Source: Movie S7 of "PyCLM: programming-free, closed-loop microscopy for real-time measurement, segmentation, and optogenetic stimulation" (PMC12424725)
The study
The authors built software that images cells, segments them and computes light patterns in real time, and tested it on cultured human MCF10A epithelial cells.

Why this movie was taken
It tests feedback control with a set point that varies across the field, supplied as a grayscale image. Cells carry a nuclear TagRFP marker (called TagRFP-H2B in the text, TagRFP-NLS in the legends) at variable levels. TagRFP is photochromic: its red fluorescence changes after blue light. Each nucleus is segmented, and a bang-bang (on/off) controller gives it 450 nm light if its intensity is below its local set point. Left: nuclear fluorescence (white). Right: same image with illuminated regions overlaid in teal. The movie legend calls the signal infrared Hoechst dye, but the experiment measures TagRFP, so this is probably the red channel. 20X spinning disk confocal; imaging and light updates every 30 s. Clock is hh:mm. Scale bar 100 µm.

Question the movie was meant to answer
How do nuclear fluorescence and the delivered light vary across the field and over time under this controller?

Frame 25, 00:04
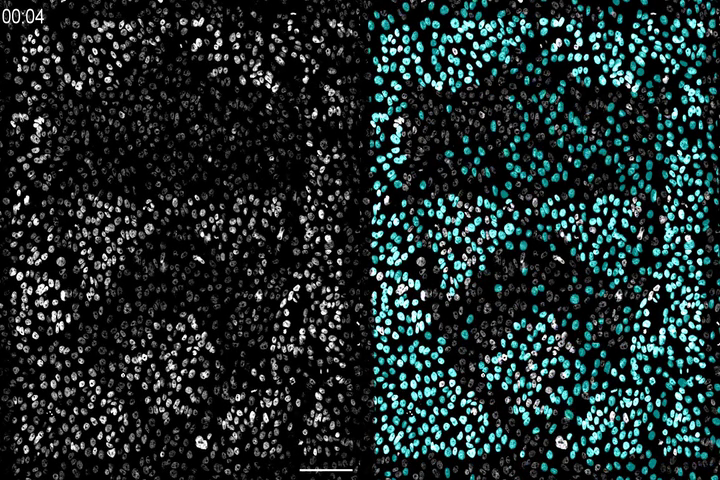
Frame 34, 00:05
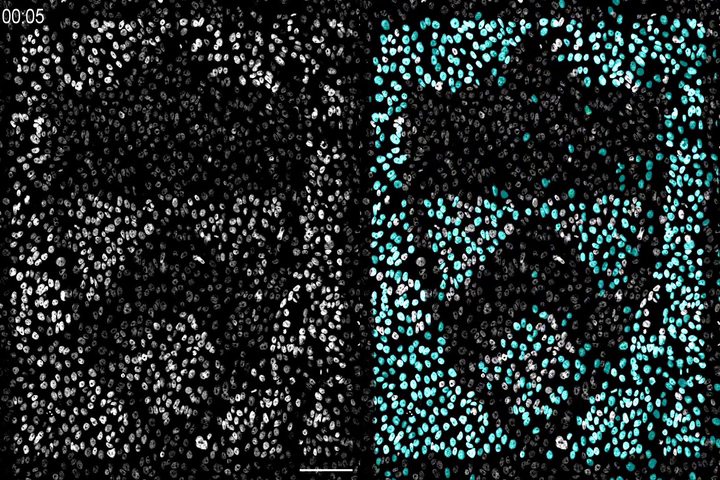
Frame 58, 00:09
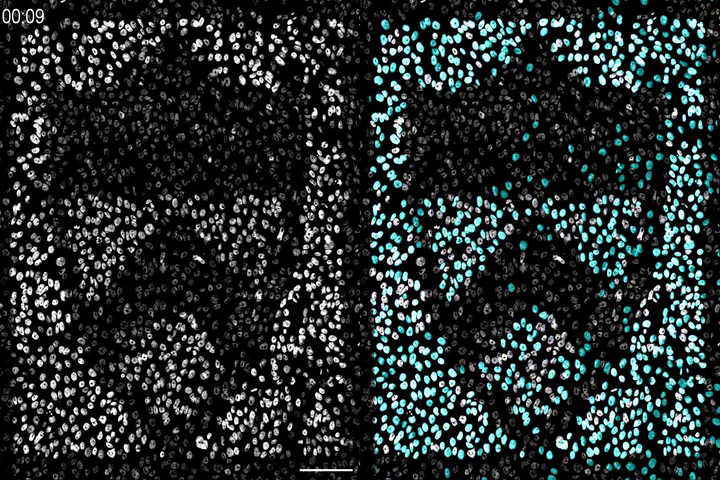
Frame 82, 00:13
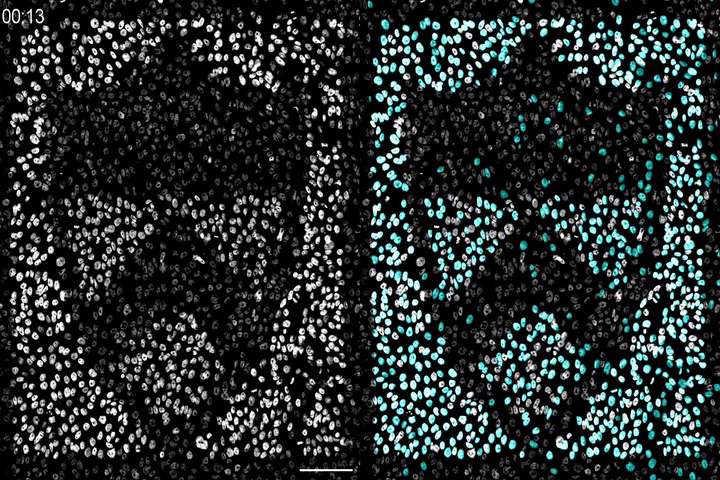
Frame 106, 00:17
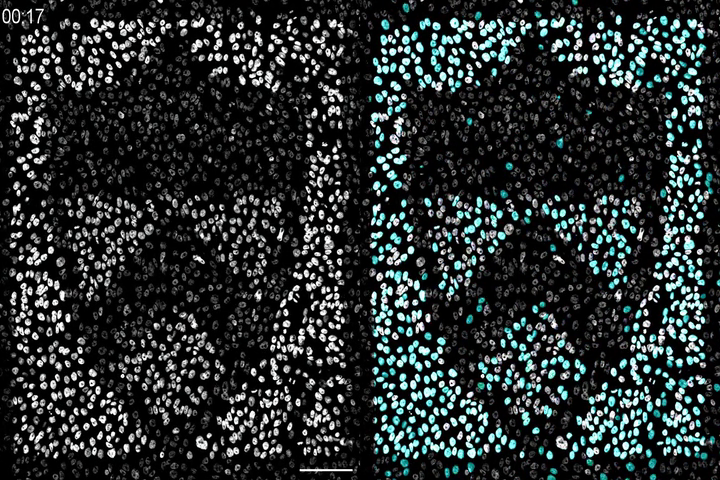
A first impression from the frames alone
Recurrent left-right seesaw in apparent TagRFP, including brightening without light, which the controller corrects as if it were biology. Frames and notes: near 4, 15, 19, 23 and 29 min the upper right and lower left change brightness in opposite directions. Unlit nuclei in the band jump up near 15, 20 and 29 min, and drop near 19 and 23 min faster than the dark fade in the companion movie. Bursts of light in the band follow the drops, and switch-offs on the right follow the rises. Inference: a tilting or drifting focal plane is most likely. A slow vertical movement of the sheet itself, or an autofocus or temperature cycle, would look the same. Either way, delivered light is partly an actuator response to a measurement disturbance, so true bright-state TagRFP may be pushed away from target while the measured value looks correct.

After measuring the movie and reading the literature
Focus wobble fools a light-feedback controller
Nuclei in one part of the field seem to brighten or dim together without light, most likely because the imaged slice shifts slightly in height, and the automatic controller gives or withholds light in response to this false change.

Two things first. Height was never shown, so a focal shift is inferred from its optical signature. And the hidden error in true TagRFP was not demonstrated: the expected residue appeared in 1 of 2 events.

What is seen is solid. I followed 992 nuclei with fixed outlines through 60 real updates. In unlit nuclei, 12 of 54 steps moved the upper right by more than 7%; in 7 of these 12 the lower left moved the other way, and in 5 it slipped by under 2% in the same direction. So the seesaw is real but lopsided. At 15 min the upper right rose 26% and the lower left fell 7%; at 23 min the values were -23% and +3%. In four single steps, 80-91% of unlit band nuclei brightened by more than 5%.

The controller responds. Band illumination rises one update after an apparent fall (r=-0.67; 0 of 42 shifted controls as strong), and this survives removal of the largest jumps. Near 19 min half the right-band nuclei were lit, up from 15%, while lower-left nuclei, made to look brighter, lost light.

The cause is probably optical. The pattern appears in open-loop Movie S5 and in S6, which share one field, so my evidence covers two fields. Each field keeps its own axis. Each nucleus has a repeatable sensitivity after the local average is removed, in 45 of 45 step pairs in S5 and in S6; a lamp gradient would not do that. Over 66 S5 steps the brightness gradient tracks gradients in apparent radius (r=0.86) and contrast (r=-0.78), whereas light-driven brightening there hardly alters contrast. Against this, single-nucleus contrast in S5 is no more coupled in steep steps than in quiet ones. A slightly tilted or uneven sheet shifting in height fits best. A moving tissue would look the same.

The paper does not discuss it in the text I read. Fig. 1C stores a focus offset per position. Fig. 4D shows unlabelled CV spikes under feedback; 5 of 7 match jumps in Movie S6, 2 do not. Steep steps can also lower CV (3 of 10), so the link is probable, not proven. The configuration files image 638 nm at every loop yet control on 545 nm alone, so the deciding reference probably exists. Focus bias is well known; what remains is a useful caution that feedback can act on it.

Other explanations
1. Controller oscillation or 450 nm bleed-through (3%). For: light and brightness are coupled. Against: pattern exists in open-loop S5; slope precedes light by one update (r=-0.67 vs -0.12 at lag 0); 80-91% of unlit band nuclei rise in single steps.
2. Real TagRFP photophysics or bleaching (2%). Against: opposite signs in one field in 7 of 12 large S7 steps and 10 of 10 steep S6 steps; falls about 3 times faster than the dark fade.
3. Laser, shading or background change across the field (6%). For: smooth gradient; a background offset could mimic part of the contrast change. Against: nucleus-specific gains, 45 of 45 pairs in each of S5 and S6.
4. Vertical movement or contraction of the sheet (5%). For: optically the same as a focus shift; nothing here excludes it. Against: abrupt, reversible, field-wide 30 s steps with <=0.3 px lateral drift.
5. Compression, repeated frames, segmentation (1%). Against: fixed masks, one frame per update, quiet steps near zero.

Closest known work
Nearest opened: PMC11368818 (passages): defocus and projection bias size, intensity and counts in widefield bacterial images. Same principle; no feedback. Left as new: only the case, i.e. a probable focus disturbance seen to steer a per-cell light controller in these movies.
PMC12424725 (opened): source; CV spikes plotted in Fig. 4D without comment.
PMC8463601 Cyberloop (opened, passages): single-cell light feedback using Perfect Focus offsets and five-slice z-stacks; the returned passages report no such disturbance.
PMC7160135 (opened, passages): TagRFP photoactivation, described as irreversible, biases ratio readouts; no spatial seesaw.
PMC8901740 (abstract only): red reference corrects motion artefacts; same remedy.
PMC12852791, PMC9213687 (keyword passages; little or nothing matched, not read in full): closed-loop optogenetics.

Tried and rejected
Texture correlation as a focus or pivot test: falls only from about 0.99 to 0.97 at events, no clear pivot; updates 42 and 45 dip field-wide, possibly compression.
S7 sharpness: anticorrelates with brightness (about -0.7), but brightness alone does that in S7. S6 light calibration: slightly shape-changing. S5 single-nucleus contrast correlation: no stronger in steep than in quiet steps, so I withdrew it as evidence.
S7 residual controls are not all null: one quiet interval (15.5-17 min) correlates up to 0.35 with an event, and quiet-step pairs reach |rho| 0.62 (S5) and 0.57 (S6), as expected if small shifts never stop.
S6 |slope| vs CV change: Pearson 0.52 but Spearman 0.15 (p=0.15); S5 0.01.
Residue of false light: 35-41 (updates 36 to 41) gave -1, +13, +18, +23% (log units) for 0-3 pulses, n=33, 17, 34, 14; updates 43 to 52 showed no trend; selection of dim nuclei confounds both.

